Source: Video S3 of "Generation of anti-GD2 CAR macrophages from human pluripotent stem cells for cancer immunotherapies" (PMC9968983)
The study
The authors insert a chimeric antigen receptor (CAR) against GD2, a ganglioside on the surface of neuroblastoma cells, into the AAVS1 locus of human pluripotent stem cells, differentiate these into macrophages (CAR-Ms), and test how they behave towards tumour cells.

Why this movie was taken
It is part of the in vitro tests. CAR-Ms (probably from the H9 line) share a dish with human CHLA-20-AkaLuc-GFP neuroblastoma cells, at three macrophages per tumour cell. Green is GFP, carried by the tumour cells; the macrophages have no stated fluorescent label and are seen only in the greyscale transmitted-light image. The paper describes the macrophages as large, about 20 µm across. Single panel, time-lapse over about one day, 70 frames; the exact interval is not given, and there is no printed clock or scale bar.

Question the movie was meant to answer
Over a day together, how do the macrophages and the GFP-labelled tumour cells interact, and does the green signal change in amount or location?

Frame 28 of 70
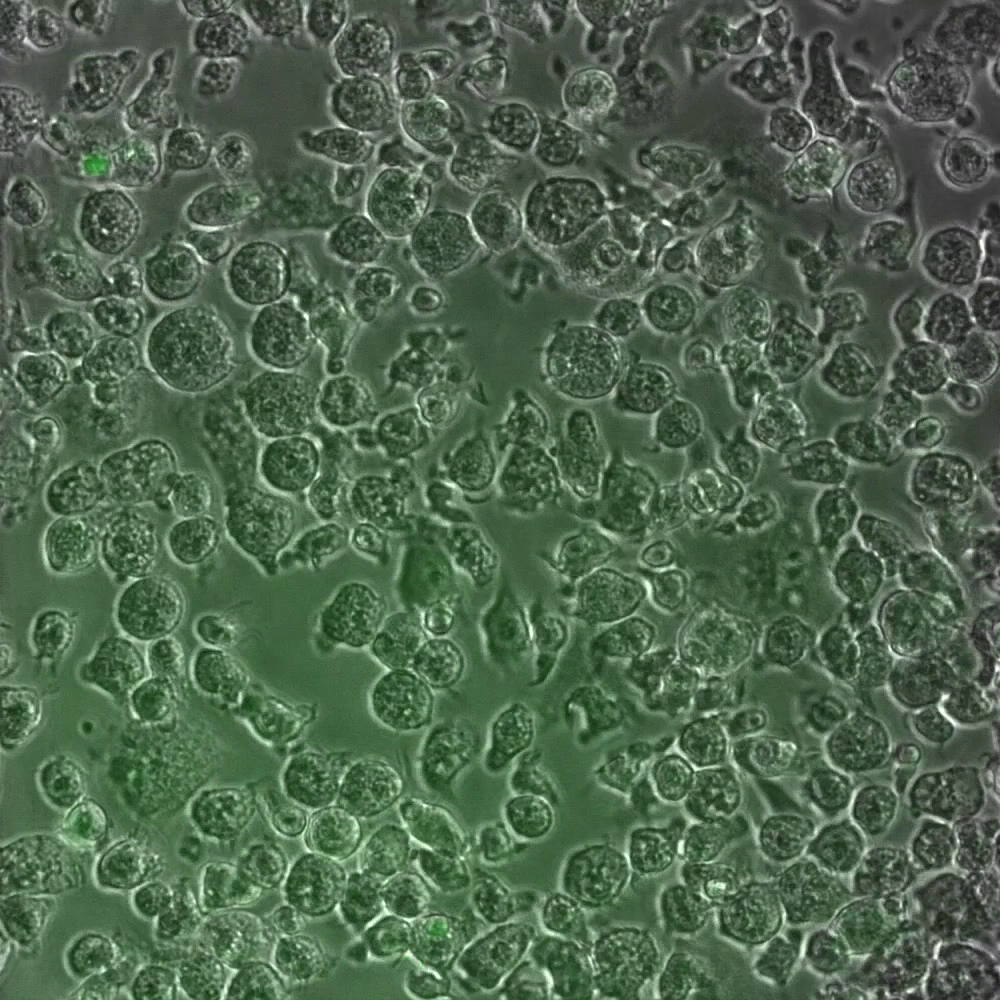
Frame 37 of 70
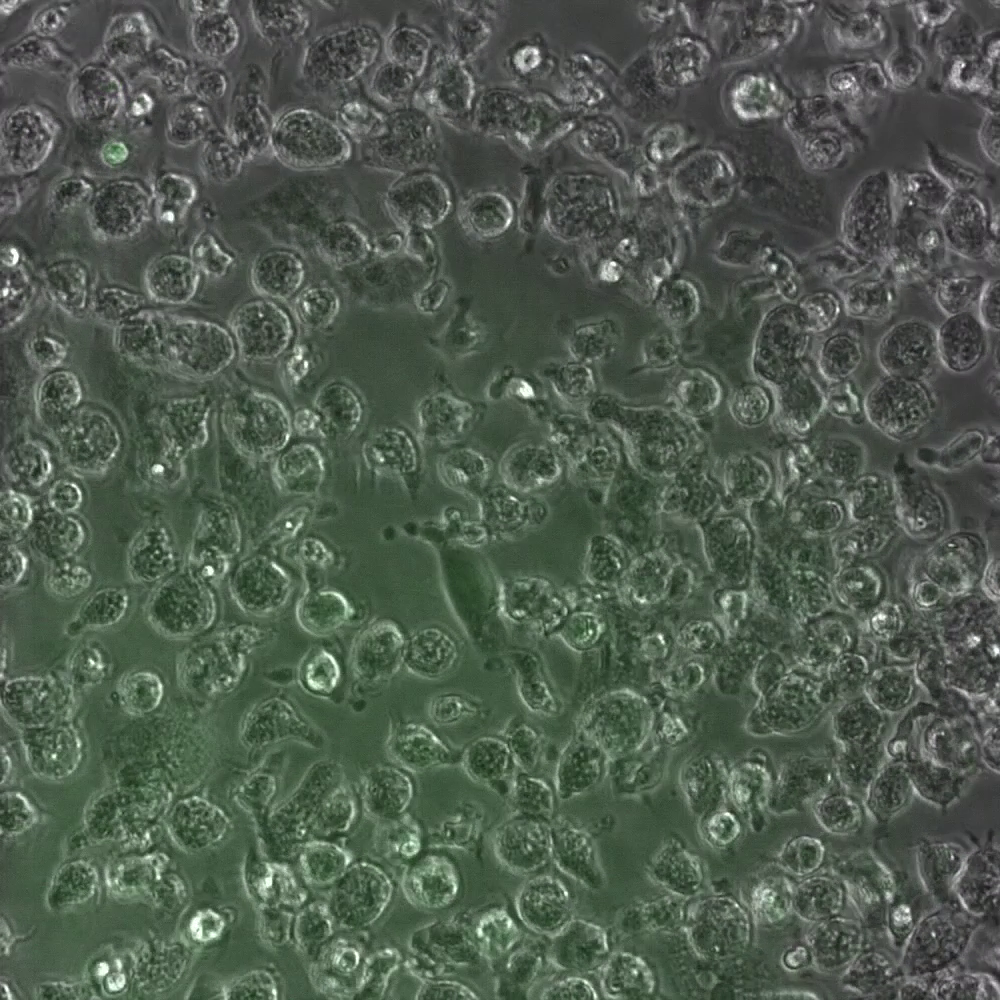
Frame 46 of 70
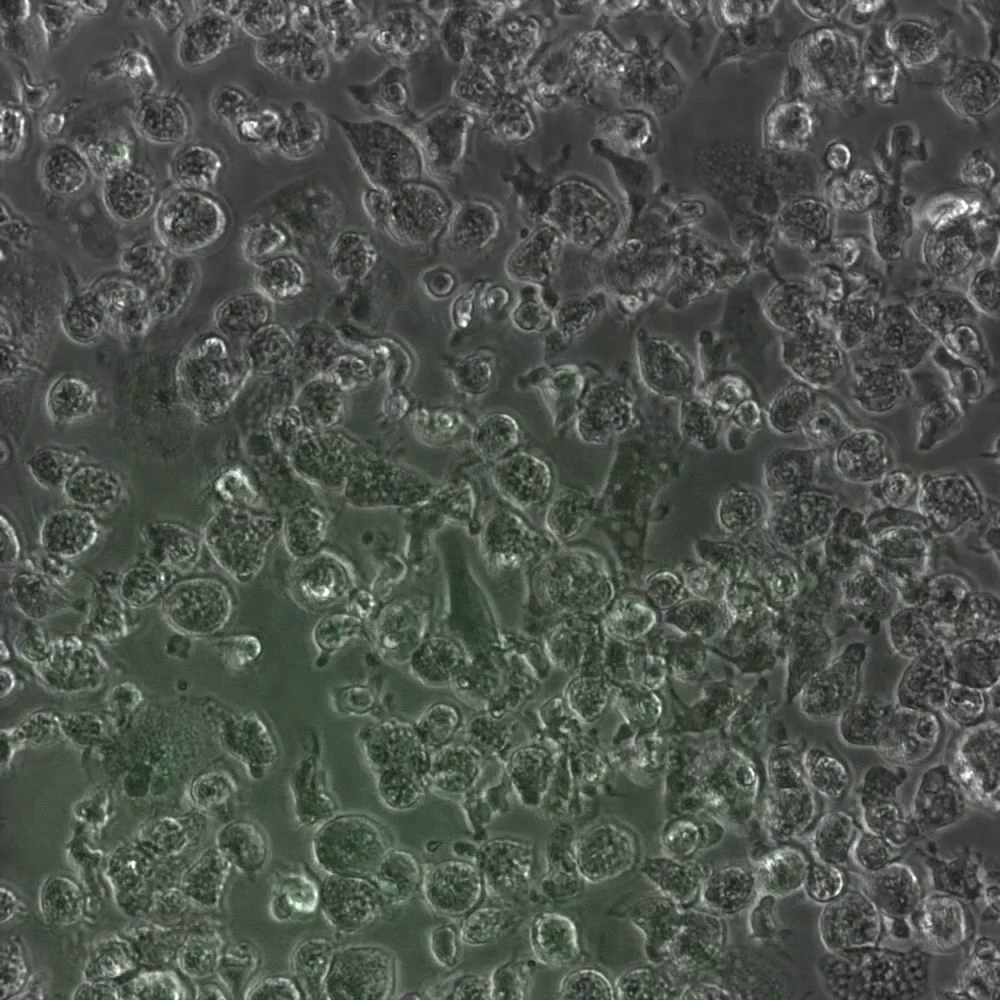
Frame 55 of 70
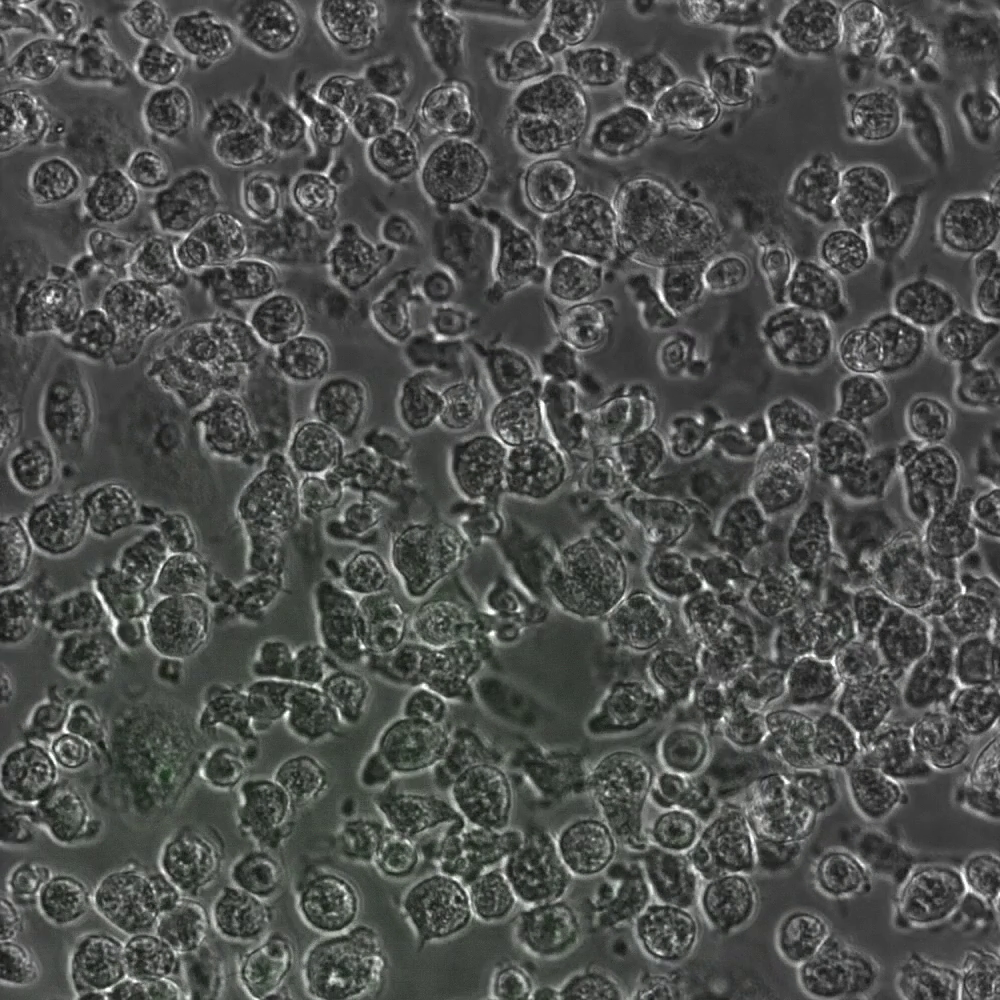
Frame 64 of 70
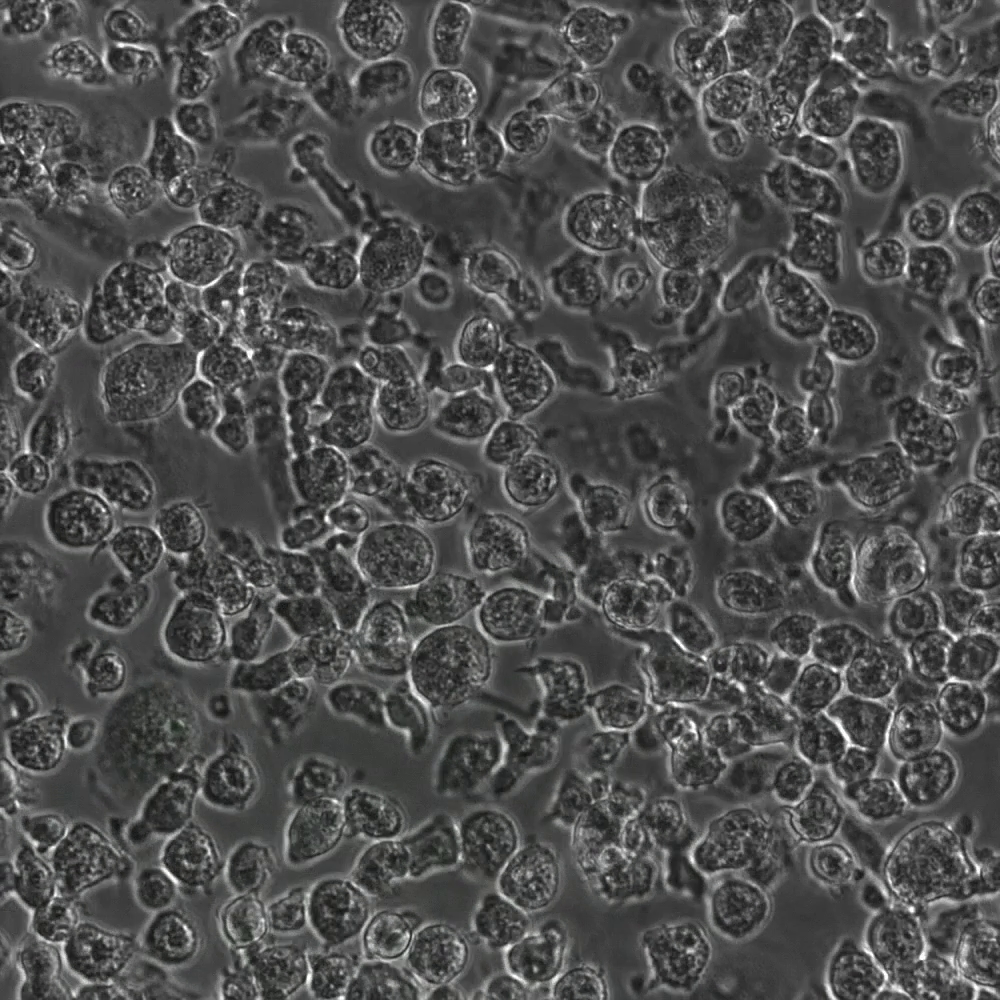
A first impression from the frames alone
Two macrophage-like cells appear to stay paired for about 40 frames while the cells around them reshuffle. Seen: nearly every close-up from about frame 24 to 64 shows a large, pale, finely granular cell beside a darker, coarsely speckled rounded cell at nearly the same site, even though other rounded cells change position extensively. From about frame 66 the large cell has shifted and the darker partner, if the same, lies at a different side. Inference: so lasting a contact among otherwise drifting cells suggests adhesion: a pair close to fusion, sister cells not fully separated, or a macrophage holding a dying neighbour. The notes treat rounded cells as generally changing neighbours and do not mention a stable pair.

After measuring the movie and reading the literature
Two macrophages stay together for hours, then part
One large pale immune cell stayed beside one darker neighbour for about 41 frames (roughly 13.5 hours), shifting around it, and then moved away with both cells intact; lasting neighbours also occur in the companion movies of unmodified macrophages.

What cannot be tested comes first: the movie has no membrane or nuclear label and one image per 20 minutes, so the cause of the contact is inferred. The finding is also a single pair.

The first reader's observation holds. A dark, speckled macrophage remains near one place from frame 16 to 69. A pale giant lies beside it from about frame 26, not 24, until 66. In 38 of 38 scored frames of the 41 they touch or lie within a halo's width; three blurred frames are unscored. Their centres are 77 +/- 8.5 px apart, and a second scoring in random order agrees, 78 +/- 9.7 px in 16 frames. Enlarged frames 26, 38 and 41 show that direct membrane contact is not certain every time.

Are they only two slow cells sharing a spot? The giant moves about 25 px per frame and swings from above right to below its partner. Shuffling its positions makes the spacing much looser, 17.7 against 8.5 px, with none of 50,000 shuffles and none of 37 circular shifts as tight; the second scoring gives p = 0.0004. A free walk would lose contact in 3-6 frames. Yet the two do not move in step, and only 1 of 7 other linked CAR pairs passes the shuffle test, against 10 of 19 in wild type. Adhesion is thus likely for this pair, but not shown to be general in the CAR movie; pushing by the crowd remains possible.

The stronger readings are not supported. No fusion is seen, and by frame 70 both cells are apart and intact. The dark cell is not consumed. Neither holds GFP above its surroundings, although late frames cannot tell. Sister cells are unlikely, with the early identity of the giant uncertain.

Long company is not peculiar to CAR cells. Linked pairs lasting at least 25 frames number 9 in the wild-type co-culture (3.2 by random placement) and 4 in the CAR movie (1.0), counts that miss this very pair. Wild-type cells given yeast form lasting chains by eye. Wells were not coated, and weak attachment lengthens contacts in epithelial cells.

The source paper does not report it in the text, figures and supplements examined. Pre-fusion contacts are known in this lineage. This is one ordinary example of lasting, reversible macrophage association, and of low interest.

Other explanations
1. Crowding, shared confinement or common drift without adhesion (about 25%): for, the dark cell is nearly immobile, the field is crowded (some cell lies within 20 px of a typical point in 26% of frames), 6 of 7 linked CAR pairs show no coupling beyond confinement, displacements are uncorrelated. Against, the distance of this pair is tighter than in all shuffles and circular shifts. Neighbours pushing the giant inward were not modelled.
2. Pre-fusion pair that stalled (about 5%): for, the giant shows several ring-like bodies at frame 61, which could be nuclei, engulfed or overlying cells. Against, no fusion seen and intact separation. Nuclei cannot be tested.
3. Giant holding a dying neighbour (about 2%): against, the dark cell keeps outline and vesicles and leaves intact. For, its ring-fit radius falls from 35 to 29 px late, a noisy fit.
4. Unseparated sisters (about 1%): unlike size and texture; apparently apart before frame 26, with uncertain identity.
5. Replacement of a partner between frames (about 2%): dark texture is distinctive; the pale cell is less secure, especially across blurred frames.

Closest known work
Nearest: PMC3422298 (opened at passages). Lifetimes of contacts between migrating MDCK epithelial cells by phase time-lapse: about 600 min on weakly adhesive and 200 min on strongly adhesive substrate. Same: long reversible contacts, similar order to about 13.5 h here. Differs: epithelial, E-cadherin dependent, many pairs. Left as new: one anecdotal example in hPSC-derived CAR macrophages.
PMC6221100 (opened at passages): human osteoclast fusion by time-lapse, with broad contact surface or phagocytic cup before fusion. Same lineage; those pairs fuse, this one does not.
PMC7554939 (opened at passages): review of contact structures before osteoclast and macrophage fusion; no matching non-fusing pair in the passages read.
PMC5896358 (abstract only): antibody crosslinking of CD13 causes homotypic aggregation of monocytes; no pair lifetimes in the abstract.

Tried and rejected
Time-mean and t-maps: slow cells in both movies, no proof of pairing. Ring-site occupancy: too permissive in a crowd. Automatic linking: missed this pair, since the pale cell moves about 25 px per frame, so its counts are lower bounds and select slow cells. In the comparison with randomly placed slow tracks, cells were allowed to overlap and pairs closer than 40 px were dropped. Ring-fit radii: too noisy. GFP: no excess. Distance threshold of 93 px: post hoc; 1 of 50,000 shuffles also stayed within it.

